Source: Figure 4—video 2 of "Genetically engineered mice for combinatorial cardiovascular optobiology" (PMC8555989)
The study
The authors built 21 mouse lines that each express a light-activated effector or a fluorescent calcium sensor in a chosen cell type, and checked where each is expressed and whether it works in living mice or isolated tissue.

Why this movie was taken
It is part of the basic description of a smooth muscle sensor line, Acta2BAC-GCaMP_GR. Smooth muscle cells express GCaMP_GR, a green calcium sensor (modified GCaMP3, brighter when calcium rises) fused to red mCherry, which serves as a reference. The movie shows GCaMP fluorescence only, in the large intestine imaged in vivo; no drug or light activation is mentioned. It is a single panel. The camera image was monochrome and was coloured afterwards in ImageJ, so colours stand for signal intensity, not different markers; the colour scale is not in the movie, but dark blue appears to be low and yellow, red and white high. No structures are labelled. Frame interval and scale are not given.

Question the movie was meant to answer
Does the calcium signal in smooth muscle of the living large intestine change over time, where, and how does it relate to any movement of the tissue?

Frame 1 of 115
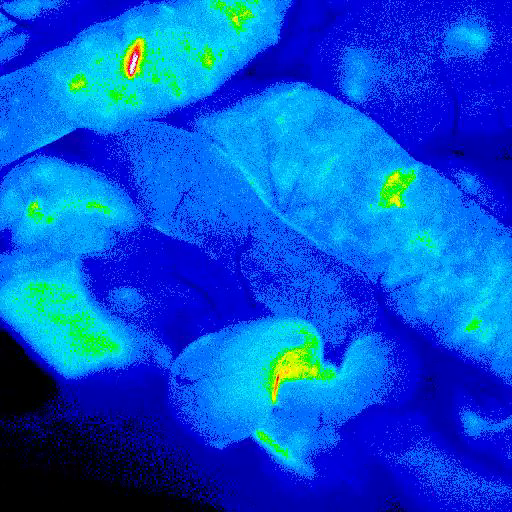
Smooth muscle in the wall of the living mouse bowel drives mixing and propulsion, and here it carries its own calcium reporter. In gut generally, an inner circular layer narrows the tube and an outer longitudinal layer shortens it. Interstitial cells of Cajal pace the muscle electrically and enteric neurons decide how strongly it responds. Depolarisation opens L-type calcium channels, calcium binds calmodulin, and myosin light chain kinase then activates myosin, so calcium should rise just before or with shortening. The gut is apparently left to its spontaneous activity, and the question is whether GCaMP signal rises, spreads and precedes wall movement.

At this moment the muscle is unevenly bright. Several loops show a moderate, fairly even signal along their walls, with scattered brighter patches and one intense narrow streak in the uppermost loop. The sharply bent lower loop is brightest at its inner fold, where muscle could be contracting with calcium raised. However, a fold also stacks more labelled muscle in the light path, and without the mCherry reference a single frame cannot separate calcium from tissue thickness or expression. The dim tissue between loops, crossed by fine dark lines, is probably mesentery or deeper bowel with blood vessels. Changes over time will be the real test.

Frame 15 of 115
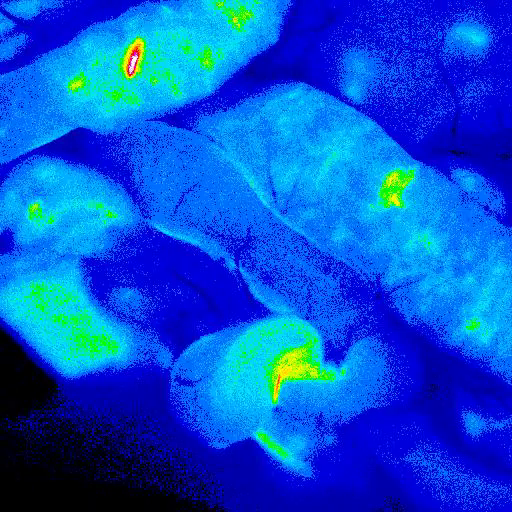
Smooth muscle along one edge of the dim segment between the loops is probably raising its calcium. Its lower margin brightens first toward the end farther from the bent loop, from about frame 8, and a few frames later along the rest of its length, taking on a slightly scalloped outline. Fine dark vessels on the segment's surface stay in place while this happens, so the wall is not obviously rolling into view, and signal seems to rise before any clear movement here. The brightening surface and its vessels make this look like bowel rather than mesentery. A calcium rise spreading through electrically coupled muscle would fit, although a small curl of the edge itself cannot be excluded.

The bent loop brightens modestly over its upper middle wall, next to a hook-shaped shoulder at the fold that was already bright at the start. Its outline and surface vessel barely move, which fits rising calcium before shortening.

The intense streak and most patches in the upper loops stay fixed, so they are unlikely to be calcium transients; uneven expression, thicker wall or autofluorescent gut contents are likelier. The inner fold's bright core also persists, so its brightness alone does not show contraction.

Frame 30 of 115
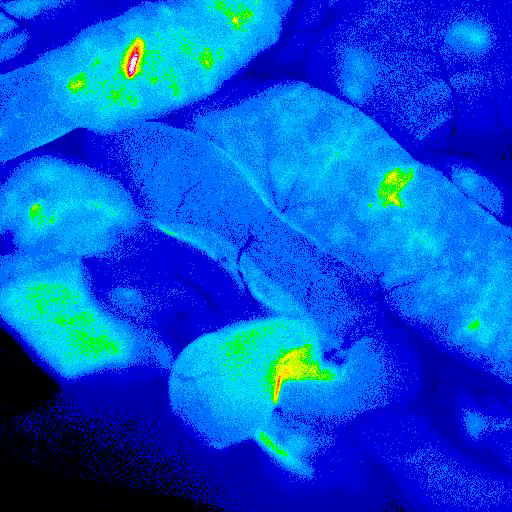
Smooth muscle of the bent loop now gives the clearest evidence of a calcium rise. GCaMP signal spreads from the upper middle wall toward the loop's rounded far end, filling in the dim crescent there, while the hooked shoulder at the fold dims slightly. The outer edge stays in place, but from about frame 21 the small dark vessels on the far end begin to slide toward the upper wall, by about 3% of the loop's length. Signal had been rising for some ten frames before that, so calcium may be leading slight local shortening or roll. Probably depolarisation is passing between coupled muscle cells and opening L-type channels, though recruitment by enteric neurons could look the same. Narrowing has not followed. The limb on the other side of the fold loses some signal as the notch between them changes shape.

In the segment between the loops, the bright margin strengthens and widens inward across the wall, while its vessels start to drift by only a small amount. A dim, deeper loop beyond the broad upper loop also lights up along one edge, and a curved band then appears farther across its width, so a similar spread may be under way there. In the small rounded loop, one patch fades, perhaps as calcium falls, which qualifies my view that most patches are fixed.

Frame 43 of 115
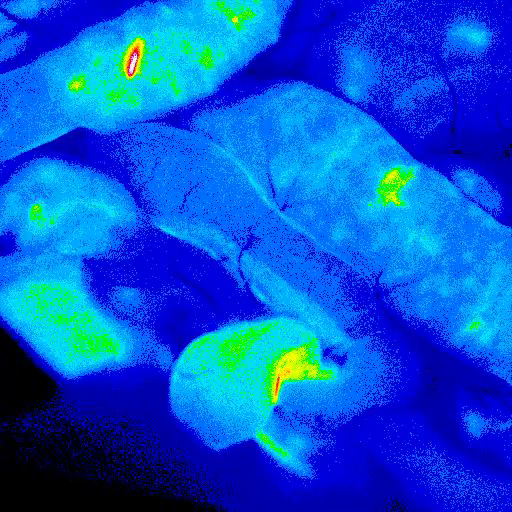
Smooth muscle of the bent loop keeps its calcium raised, and the rise deepens. GCaMP signal strengthens along the upper wall into a broad band, while the rounded far end fills in further. The outline barely changes, but the far-end vessels keep sliding toward the upper wall inside it, to roughly 6% of the loop's length. The muscle is probably building tone, perhaps by continued calcium entry, and pulling or rolling the wall slightly without closing the tube.

In the segment between the loops, a calcium rise travelling across the wall becomes more plausible. The original margin fades along much of its length, most clearly at the end far from the bent loop, while the bright band shifts inward toward the middle of the wall and also reaches closer to that loop. Coupled muscle recovering behind an advancing front would do this. The surface vessels drift the same way, but less than the band does, so some rolling of the wall contributes without explaining the whole shift.

In the dim, deeper loop beyond the broad upper loop, signal leaves the lower part of the wall while a curved band persists nearer mid-wall, another sign of spread across the width of a tube. The small rounded loop loses a little more signal, fitting relaxation there. The lower-left loop changes no more than flicker, so the activity is local rather than a rise across all the bowel.

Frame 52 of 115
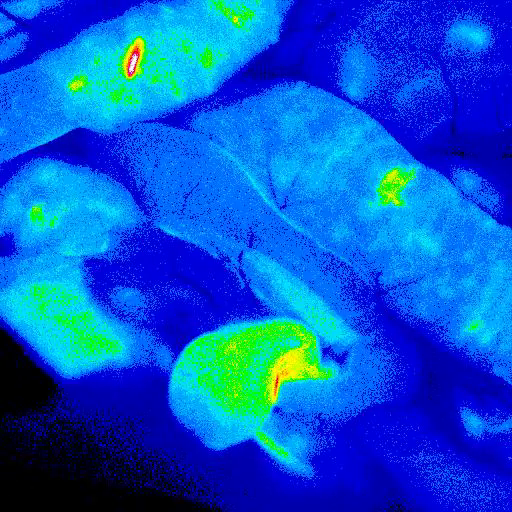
Smooth muscle of the bent loop undergoes its strongest calcium rise so far, and it does so almost as one unit. From about frame 44, GCaMP signal climbs together in the hooked shoulder, the middle wall, the edge below the fold and the rounded far end, with no clear order among them. This differs from the earlier, gradual spread: depolarisation may have crossed threshold in well-coupled muscle, or a neural input may have reached the whole loop at once. The outer contour stays almost fixed and the surface vessels have nearly stopped sliding, so stacking of moving tissue is a poor explanation. The tube still does not visibly narrow: force may be lagging behind calcium, or contents may be resisting shortening.

The far end joins this rise, so its muscle sustains and adds to its earlier activation.

In the segment between the loops, the scalloped margin thins to an edge as signal gathers and strengthens in a smooth band inside it, toward the bent loop. The vessels move little in this interval, which strengthens the case for a true calcium rise in that band. The lower-left loop stays steady, arguing against a field-wide brightness change.

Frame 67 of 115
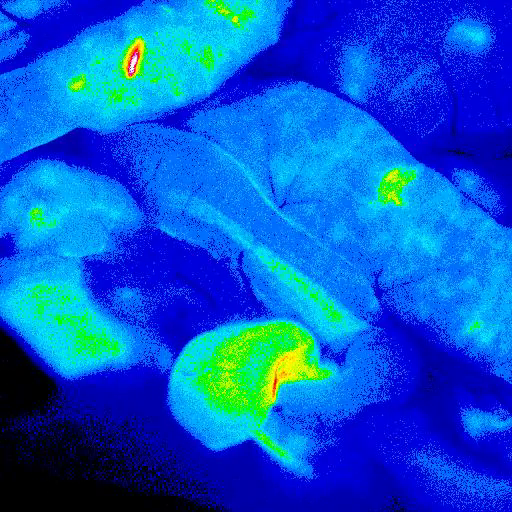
Smooth muscle of the bent loop reaches its calcium peak around frame 60 and starts to recover. GCaMP signal rises further until then across the shoulder, middle wall and rounded far end, nearly together, and by now has slipped back everywhere, most in the shoulder and far end. The contour and surface vessels hardly move through this turn, so it is best read as calcium entry being overtaken by removal. Visible narrowing still does not follow, so calcium and force remain hard to link.

Muscle in the segment between the loops activates more strongly, and the active band moves farther from its original margin, well into the middle of the wall. A fainter streak appears behind it, on the far side of the branching vessel, and lengthens back toward the far end. It too lies in mid-wall, inside the margin that had already faded, so it is probably newly recruited muscle rather than the same cells firing again. A wave spreading around the tube's circumference would fit: colonic slow waves recorded in dogs travel mainly that way (PMC8520224), and calcium waves in embryonic mouse gut spread fast around the circumference and need gap junctions and L-type channels (PMC11458798). The surface vessels drift only a fraction as far as the band, so rolling or folding of the wall can explain only part of it. The lower-left loop stays within flicker.

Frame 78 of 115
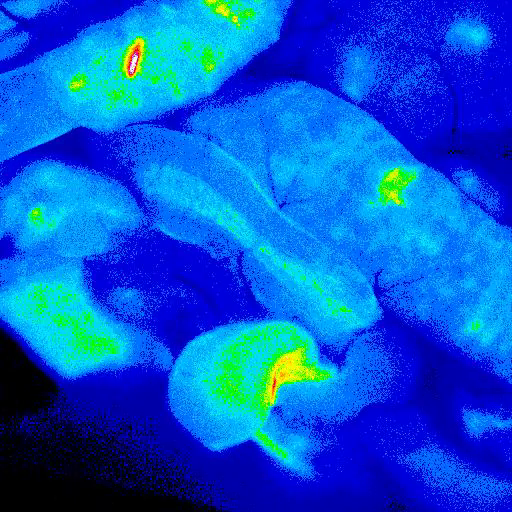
Smooth muscle of the bent loop is now well into recovery from its calcium rise. GCaMP signal falls over the shoulder, middle wall and far end until about half of the rise is gone, while the bright fold core persists and neither the contour nor the surface vessels move. That fall in still tissue is the best evidence so far for a true calcium transient. L-type channels are probably closing while pumps return calcium to the sarcoplasmic reticulum and out of the cell. The persistent fold core fits stacked wall or heavy expression better than active contraction.

Muscle in the far half of the segment between the loops does the opposite: the mid-wall streak brightens and broadens, strongest next to the older band and weaker toward the far end. The older band loses intensity but spreads farther across the wall as the tip near the bent loop becomes fuller and rounder. Both halves therefore look like one activation still advancing across the tube, with the far half lagging. The changing tip and a small further drift of the surface vessels show that wall movement also contributes. The lower-left loop stays within flicker, so the bent loop's fall is not field-wide dimming or bleaching.

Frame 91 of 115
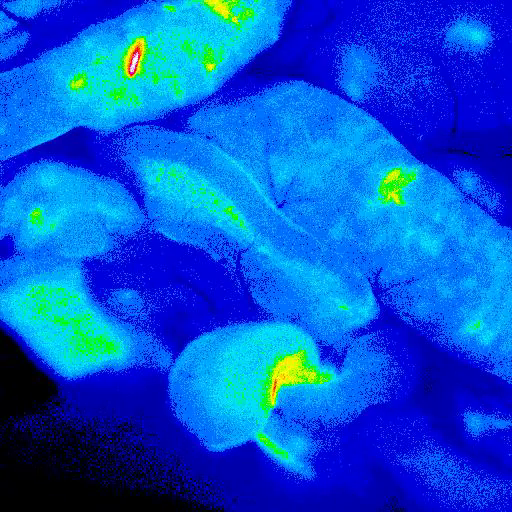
Smooth muscle of the bent loop continues to recover: GCaMP signal drains from the shoulder and middle wall until most of the earlier rise is gone, again without a matching change in outline. This slow, graded fall fits calcium being pumped back into stores and out of the cells, though the movie cannot say which route dominates. The fold core changes much less, so its brightness does not closely track this transient.

Muscle in the segment between the loops divides into opposite phases. The half near the bent loop fades, probably recovering, while the far half brightens into a broad, beaded band that now covers mid-wall. Only the lower margin of that half was active earlier, so this is calcium rising in muscle the activity had not yet reached. Signal appears first next to the segment's middle and later at the far end, so activity is spreading along the tube away from the bent loop as well as across it. The surface vessels are almost still in the later part of this interval, which favours calcium over folding as the cause of the contrast.

In the uppermost loop, patches on one side begin to strengthen inside a fixed contour. The lower-left loop stays within flicker.

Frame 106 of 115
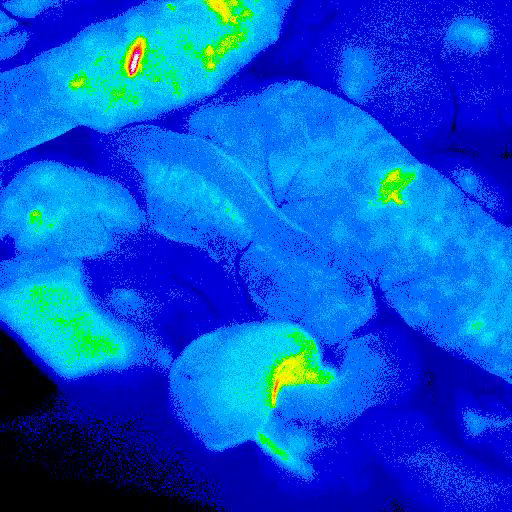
Smooth muscle in the segment between the loops is now recovering along its whole length. GCaMP signal leaves the half near the bent loop first, then drains more gradually from the far half. The rough outline of the far half is kept as it fades, so falling calcium is a better explanation than unfolding alone.

Muscle of the bent loop starts a new, local rise in the hooked shoulder beside the fold, from about frame 100, while the rest of the wall stays low. The same hook was already bright when the movie began, just before the large rise developed in the neighbouring wall. Repeated activity at one site suggests a favoured initiation point, perhaps local pacemaker cells or a repeated neural input, though its earlier onset was not recorded, and the bright fold core changes shape slightly, so some stacking of wall may contribute.

In the uppermost loop, patches along one side brighten strongly and merge inside a fixed contour while the intense streak persists. My view that most patches there are fixed was too broad: some may be active muscle, although shifting autofluorescent contents remain possible. The lower-left loop stays within flicker.

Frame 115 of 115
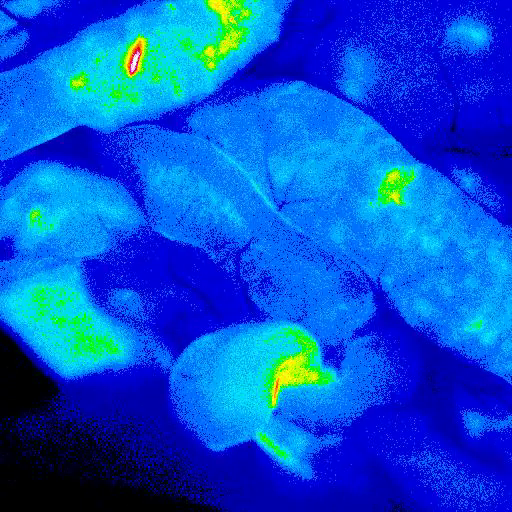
Smooth muscle in the segment between the loops continues to recover but has not fully done so. The half near the bent loop is close to its starting level along its lower edge, while the far half keeps a faint patterned GCaMP signal clearly above where it began, so calcium clearance is outpacing entry but is not complete. The surface vessels shift slightly back along the tube as signal falls, which could be the wall relaxing, and the groove beside the neighbouring loop shifts too.

Muscle of the bent loop slowly extends its second rise within the hooked shoulder, with a modest gain beside the fold and little spread into the middle wall. Probably the same site is being excited again, but the movie ends before showing whether this becomes another full transient.

In the uppermost loop, the patches along one side strengthen and join into a continuous band inside a fixed contour, which makes active muscle more likely there without excluding shifting contents. The lower-left loop stays near flicker.

Overall, calcium probably rises and falls locally and out of phase between segments, spreading partly across the width of a tube. In the bent loop and the segment, signal began to rise before the wall began to slide, but no strong narrowing followed, so the movie only suggests, and does not establish, that calcium leads contraction.

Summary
Smooth muscle in the living bowel wall contracts when depolarisation lets calcium in and calcium-calmodulin switches on myosin light chain kinase. Known pacemaker cells and enteric neurons set this timing, but neither is visible here. Times are frame numbers because the interval is not given.

The bent loop's muscle ran one nearly complete calcium cycle. GCaMP signal rose in the upper middle wall from about frame 10, reached the far end by 30, climbed almost everywhere together from 44, peaked near 60 and was mostly gone by 91. A new rise in the hooked shoulder began around 100 and was still growing at 115.

In the segment between the loops, muscle brightened along its lower margin from about frame 8. The active band then moved across the wall, reaching mid-wall near the bent loop by 67 and in the far half by 91. It was fading but not back to its starting level at 115. A dim, deeper loop showed a similar sideways spread (20–50). Patches on one side of the uppermost loop grew from about 70 and strongly after 91, while the lower-left loop stayed steady. Calcium therefore probably cycles locally, with recovery by pumping and reduced entry, rather than rising across all the bowel together.

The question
The movie answers this partly. Signal clearly changes over time and differs between regions. The bent loop shows it best: it peaks near 60 and falls by 91 while contour and surface vessels stay still, so calcium is the likeliest cause. In the segment the band crosses the wall about three times as far as the surface vessels drift, so wall movement explains only part of the change.

Movement is slight and seems to follow. In the segment the margin brightened from about frame 8, but vessels stayed put until after 20. In the bent loop signal rose from about 10, and vessels began sliding at about 21, moving by under a tenth of the loop's length by 50. The loop's strongest rise (44–60) brought no narrowing. Without the mCherry reference, calcium cannot be fully separated from tissue thickness.

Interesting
1. The active band in the segment moves sideways across the tube, not only along it. A wave around the circumference would fit: colonic slow waves in dogs travel mainly that way (PMC8520224), and calcium waves in embryonic mouse gut do so before spreading lengthwise (PMC11458798). Confidence is moderate for the spread, low for the mechanism, since the wall also rolls slightly. mCherry tracking and gap-junction block would test it.

2. The bent loop's hooked shoulder is bright at frame 1, dims, and brightens alone again at 100–115. This could mark a favoured pacemaker site or a repeated neural input. Confidence is low, since the first onset was not recorded and the adjoining fold is thick. Longer ratiometric recordings, with and without tetrodotoxin to silence neurons, would test it.

3. The bent loop's muscle raises calcium without evident narrowing. Calcium may be setting tone, contents may resist shortening, or the longitudinal layer may be involved, as the slight sliding of surface vessels hints. Confidence is low. Simultaneous pressure and diameter measurements, with L-type channel block, would show whether force follows.

